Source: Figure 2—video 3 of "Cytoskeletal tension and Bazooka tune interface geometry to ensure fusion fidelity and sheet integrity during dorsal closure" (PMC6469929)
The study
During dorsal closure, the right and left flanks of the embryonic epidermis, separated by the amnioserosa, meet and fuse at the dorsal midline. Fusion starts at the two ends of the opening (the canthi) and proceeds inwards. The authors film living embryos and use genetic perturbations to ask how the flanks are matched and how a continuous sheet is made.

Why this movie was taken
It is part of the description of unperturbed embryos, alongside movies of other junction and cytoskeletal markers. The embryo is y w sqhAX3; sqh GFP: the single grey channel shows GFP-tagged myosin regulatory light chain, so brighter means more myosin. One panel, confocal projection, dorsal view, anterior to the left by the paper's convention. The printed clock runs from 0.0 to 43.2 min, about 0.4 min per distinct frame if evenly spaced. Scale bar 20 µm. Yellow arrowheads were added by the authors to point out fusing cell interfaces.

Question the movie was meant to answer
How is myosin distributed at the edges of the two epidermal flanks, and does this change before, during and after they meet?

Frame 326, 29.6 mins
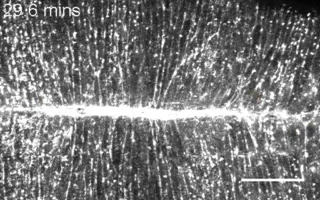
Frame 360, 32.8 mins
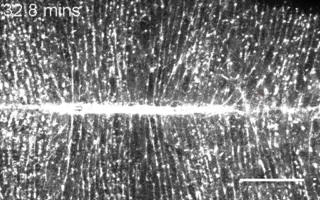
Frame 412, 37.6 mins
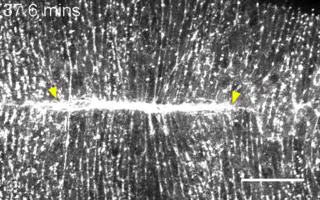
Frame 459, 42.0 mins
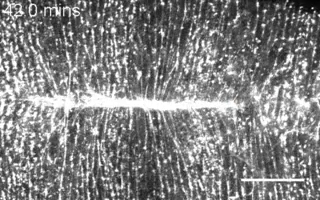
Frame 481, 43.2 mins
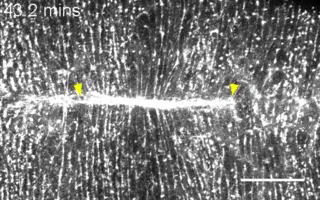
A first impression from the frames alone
Surviving cable ends near repeated myosin-rich borders, suggesting that its loss halts at segment-scale positions. Seen: the dense band does not shorten smoothly. Its posterior end draws back around 31 min and again by about 36 min. It then stops bluntly for the last 6 min, a few µm inside the strong border that reaches the midline posteriorly. The anterior front runs past or frays around the equally strong anterior border, and the final anterior arrowhead also lies a few µm inside it. What remains spans roughly the two intervals between three prominent borders, with the central border near its middle. Known: the dorsal epidermis is segmentally patterned, and boundary cells differ in actomyosin and adhesion. Inference: cable disassembly may be gated by segmental identity as well as by contact age, with boundaries acting as start or stop points. With one embryo and two ends, coincidence is a serious alternative, as is simple dependence on seam age.

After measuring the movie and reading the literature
Dorsal seam myosin clears unevenly, then slows
In one fly embryo, the bright myosin band left after the two sides of the back join shrinks quickly at its rear end and then slows sharply for about seven minutes, but whether segment boundaries set that position is untested.

The test that would decide this finding, Sqh with a segment marker in several embryos, cannot be run on these files. What follows is one embryo with two band ends.

When the flanks of the fly epidermis meet, each brings a myosin cable and the fused seam begins as a dense band. The source paper already reports that this band recedes as cells interlock, and shows this embryo doing so.

At the posterior end the first reader's stop is visible. The front reaches x≈234 at 36 min and stays there in the image to 43 min under three of four thresholds. The fourth threshold finds no stable front, because the band inside the end is patchy and dimming. Tissue is still being drawn outwards, so measured against tissue lines the front has slowed, from about 1.8 to 0.4 µm/min, and has not halted. The earlier steps depend on the threshold.

The border match is weaker. The front crossed the posterior border and then lay 2.5 to 6 µm inside it, the distance growing. That border is the strongest upper line at 25 min but not in the top nine at 38 min. At the anterior there is no single front: a hole opens about 3 µm posterior to the strong border, band just anterior of it is brighter, and band further anterior is dimmer again. The hole may be a slit between two cables.

One fixed delay after contact would have carried the posterior front another 6-8 µm inwards by the last frame. Contact times are approximate and the band is clipped, so locally variable delay is likely, not shown.

For actin, the engrailed-marked Utrophin movie gave a mixed answer. In panel B the three latest windows have residual actin just posterior to the stripes (p 0.03, 0.004, 0.03), and the three earlier do not. Panel A has one of five windows at 0.049 and one negative effect. The window was chosen after viewing. I could not place stripes in the Sqh embryo, so this cannot be transferred to myosin.

The paper notes striped Vinculin and shows slower actin clearance with Bazooka RNAi in stripes, and groove cells at segment borders are known to be distinct. A segment effect is therefore plausible, but coincidence explains the positions of two ends equally well. What remains new is small: a measured slowing of a known recession, in one embryo, cause untested.

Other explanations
1. Strict age of contact with one fixed delay (about 20%). For: overall inward retreat; dimmest seam anteriorly is the oldest; interior dimming continues. Against: predicted final posterior front is 6-8 µm too far in; anterior hole is out of order.
2. Coincidence of end and border positions (about 50%; compatible with variable delay). For: 2 ends, 1 embryo; changing front-border distance; a random site lies within 20 px inside a border about 22% of the time (my arithmetic for 85-95 px spacing). Against: both ends do lie within about 6 µm of strong lines at some time.
3. Clipping, focus or a groove leaving the projection (about 20% as major contributor). For: band clipped near 250; dark patch just behind the blunt end. Against: neighbouring puncta and lines remain visible. No z information, so untested.
4. Segment-gated disassembly (about 25%): only the 1-of-2-panel actin result supports it.
5. Bleaching or drift (<5%): measured against tissue lines the slowing remains.

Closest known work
Nearest: PMC6469929 (source; opened, passages). Same: myosin recedes along the seam as contacts interlock, in this very embryo. Left as new: the measured slowing of the posterior end, and the uneven anterior clearing, in 1 embryo.
PMC2882433 (opened, passages): groove and mixer cells at the segment border have high Enabled and insert at the leading edge; concerns cell mixing, not seam myosin loss.
PMC5851697 (opened, passages): cable and seaming in Megaselia; nothing on segment-dependent disassembly in passages seen.
PMC5964650, PMC6302072, PMC7665897, PMC5339884: abstracts only; boundary actomyosin, or sealing defects.
Six searches returned no paper on segment-gated loss of the fused dorsal cable; the search covers titles and abstracts only.

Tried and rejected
Automatic canthus detection was noisy and still rough, so contact times also came from the supplied sheets. Threshold 235 gave no stable front. The off-seam-corrected actin measure was disturbed by display jumps at frames 259, 289 and 515 of Figure 6—video 3; the phase test used locally detrended raw seam values. First panel cut in that movie was wrong and was redone. Kymograph of Figure 2—video 2 rejected because the path left the seam and the display jumped. Puncta texture could not place segment phase in the Sqh movie.

